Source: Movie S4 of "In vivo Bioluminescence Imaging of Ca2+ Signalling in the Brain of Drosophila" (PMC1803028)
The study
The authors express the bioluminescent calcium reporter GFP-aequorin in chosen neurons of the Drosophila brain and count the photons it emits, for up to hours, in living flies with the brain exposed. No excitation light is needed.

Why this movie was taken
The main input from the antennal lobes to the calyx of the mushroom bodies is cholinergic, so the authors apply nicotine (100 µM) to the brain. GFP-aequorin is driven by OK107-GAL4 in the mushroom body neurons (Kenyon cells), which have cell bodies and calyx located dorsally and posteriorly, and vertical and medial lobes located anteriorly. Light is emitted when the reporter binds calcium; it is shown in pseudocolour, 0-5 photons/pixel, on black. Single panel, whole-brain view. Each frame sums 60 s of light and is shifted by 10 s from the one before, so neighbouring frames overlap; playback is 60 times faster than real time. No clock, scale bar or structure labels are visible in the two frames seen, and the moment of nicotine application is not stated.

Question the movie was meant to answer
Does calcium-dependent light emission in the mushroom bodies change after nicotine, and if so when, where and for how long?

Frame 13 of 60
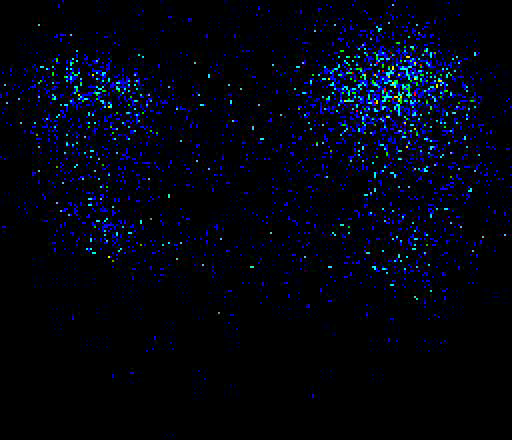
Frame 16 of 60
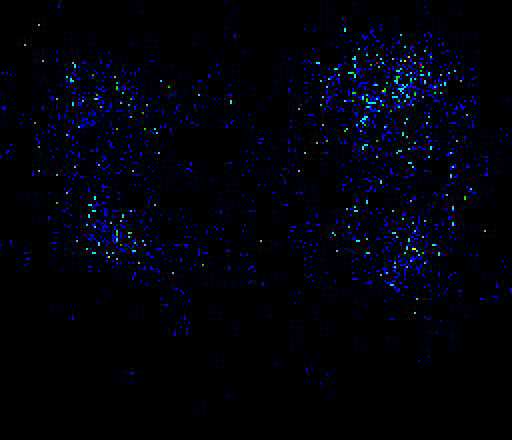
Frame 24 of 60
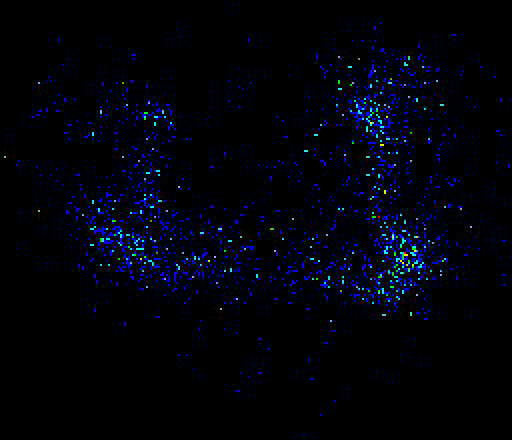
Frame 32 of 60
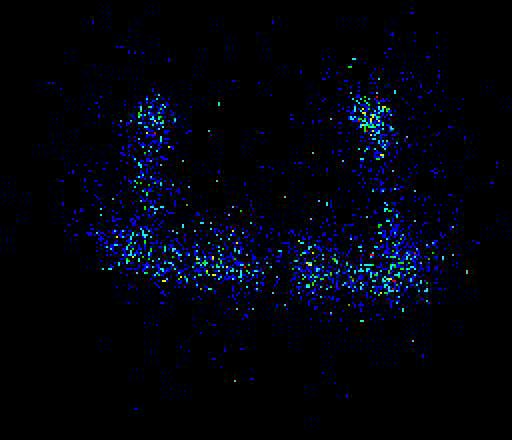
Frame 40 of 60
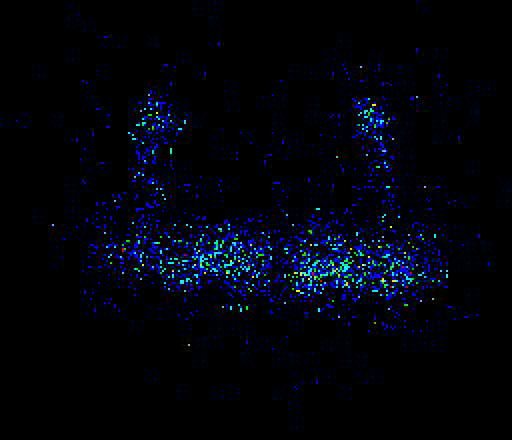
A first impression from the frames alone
A separate axonal calcium response builds minutes after the calyx and cell-body response has begun to decay. Seen: dorsal emission falls from about frame 9, while compact ventral clusters gain light from about frames 12-16. Both lobes are outlined by frames 23-25, and lobe light grows until about frames 38-41, four to six minutes after first light. The windows are of equal length, so this is a real rise in photon rate. Known: action potentials cross these axons in milliseconds, and spent aequorin can only dim a region. Inference: the axons enter a second calcium state with its own trigger, such as endoplasmic reticulum release or delayed modulatory or recurrent input, rather than passively following the soma. The caption disappears between frames 7 and 9. If it marks the drug application, most of the lobe response develops after application ends, so it would be an after-effect or a rebound. This fly has no control, and slow drug penetration remains possible.

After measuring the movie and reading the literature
Mushroom body lobes light up minutes after nicotine
After nicotine, the cell-body and input region of fly memory neurons lights up with calcium first and fades, and minutes later the axon lobes of the same neurons light up in a separate, slower wave; this is the source paper's own main finding.

What could not be tested: I have no vehicle recording with nicotine, no dye to follow the drug and no focal application, so mechanism rests on the paper's own experiments and on single example movies.

The observation itself is real. I decoded relative photon counts from the pseudocolour of Movie S4, which shows one fly. In both hemispheres, calyx and cell-body light peaks at frames 7-8 and has almost gone by frame 21. The junctions then grow from frames 11-12, and the medial lobes peak at frames 38-39, about five minutes after the calyx. Between non-overlapping frames 13 and 37, left medial light rises from 110 to 2685 counts while left calyx falls from 3038 to 191. The junction/calyx ratio climbs from about 0.3 to 8, which scattered calyx light cannot do.

The full calyx-then-lobe sequence repeats in S5A. S5B shows the lobe wave but not the preceding calyx phase, so it cannot test the order. Potassium makes calyx and lobes peak together with no second wave (Fig 1D). Thapsigargin leaves a faint late arc. In the dunce example the lobes stay flat until potassium is given, although about half of dunce responses in Fig 4C keep a late rise.

The best explanation is a second, store-dependent calcium response in the Kenyon cells. The paper reports that thapsigargin reduces it and tetrodotoxin does not. This supports the reader's endoplasmic reticulum option and counts against spiking input. The trigger, channel and site of release remain untested. Two measurements weaken a purely axonal reading: dorsal light also rises during the wave in S5B, and persists in S5A. Scatter from the lobes may contribute. Slow drug movement is not excluded, as perfusion was by gravity at 1 ml/min. A rebound after washout fits the timing but was not tested. I therefore judge the interpretation partly supported.

None of this is new. The abstract and results report the delayed lobe response, cite this very movie, plot it in Fig 3B-D and test it in Fig 4. A later paper with the same driver, reporter and drug, PMC4596083, describes a lobe response that lags by seconds, not minutes.

The one detail without words in the paper is that the junction brightens before the vertical tips and medial lobes in S4. Fig 3A already shows the spots at 100 s, and the lead is not clear in S5B. The paper's sequence of lobe classes explains it equally well, so I give an outward-moving wave a low probability and score the finding low.

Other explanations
1) Late arrival or slow clearance of nicotine at the lobes, about 18%. For: gravity perfusion at 1 ml/min, no dye control. Against: an early medial lobe peak in Fig 3B and Fig 4B traces (scatter could add to it); reduction by thapsigargin and dunce; lobe classes firing in sequence within overlapping tissue in S5A and S5B. KCl reaching lobes at once shows access for a small ion only. 2) Recurrent or modulatory spiking input, about 7%. Against: TTX does not reduce it (n = 6, 4 flies). Spike-independent release is not excluded. 3) Rebound on nicotine withdrawal as sole cause, about 4%. Caption (frames 2-7) and the Fig 3B bar suggest about 1 min of nicotine, so timing allows it; no long application was tested. 4) Optical scatter or windowing artefact, below 1%: ratio test and non-overlapping frames.

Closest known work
PMC1803028 (opened; source): same movie, same claim, same store explanation, with TTX, thapsigargin and dunce. Nothing of the finding is left as new; only the junction-first order is not described in words. PMC4596083 (opened at relevant passages): same driver, reporter and drug; medial lobe response delayed against calyx/cell bodies, but peaking about 10 s after onset and lasting about 55 s, in papain-treated brains, so a faster event. PMC5960692 (abstract only, not opened): post-odour calcium in Kenyon cells, a different stimulus.

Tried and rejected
Calyx scatter: rejected by the changing ratio. Window artefact: rejected with non-overlapping frames. General result of strong stimulation: rejected by KCl (1 movie; Fig 1D). Complete block by thapsigargin: not supported; a faint late arc remains in S6. Hidden late response in dunce S7 under the display threshold: unthresholded lobe brightness is flat at 3.1 left and 2.9-3.0 right from frames 31 to 76, then about 100 with KCl, but the display may clip very dim light and this is 1 example; the paper shows 28.5% + 24% of dunce responses with a late rise (Fig 4C). Junction-first as a general rule: not supported, clear in 1 of 3 wild-type nicotine movies. My first report counted S5B as a full repeat; measurement shows it lacks the calyx phase.

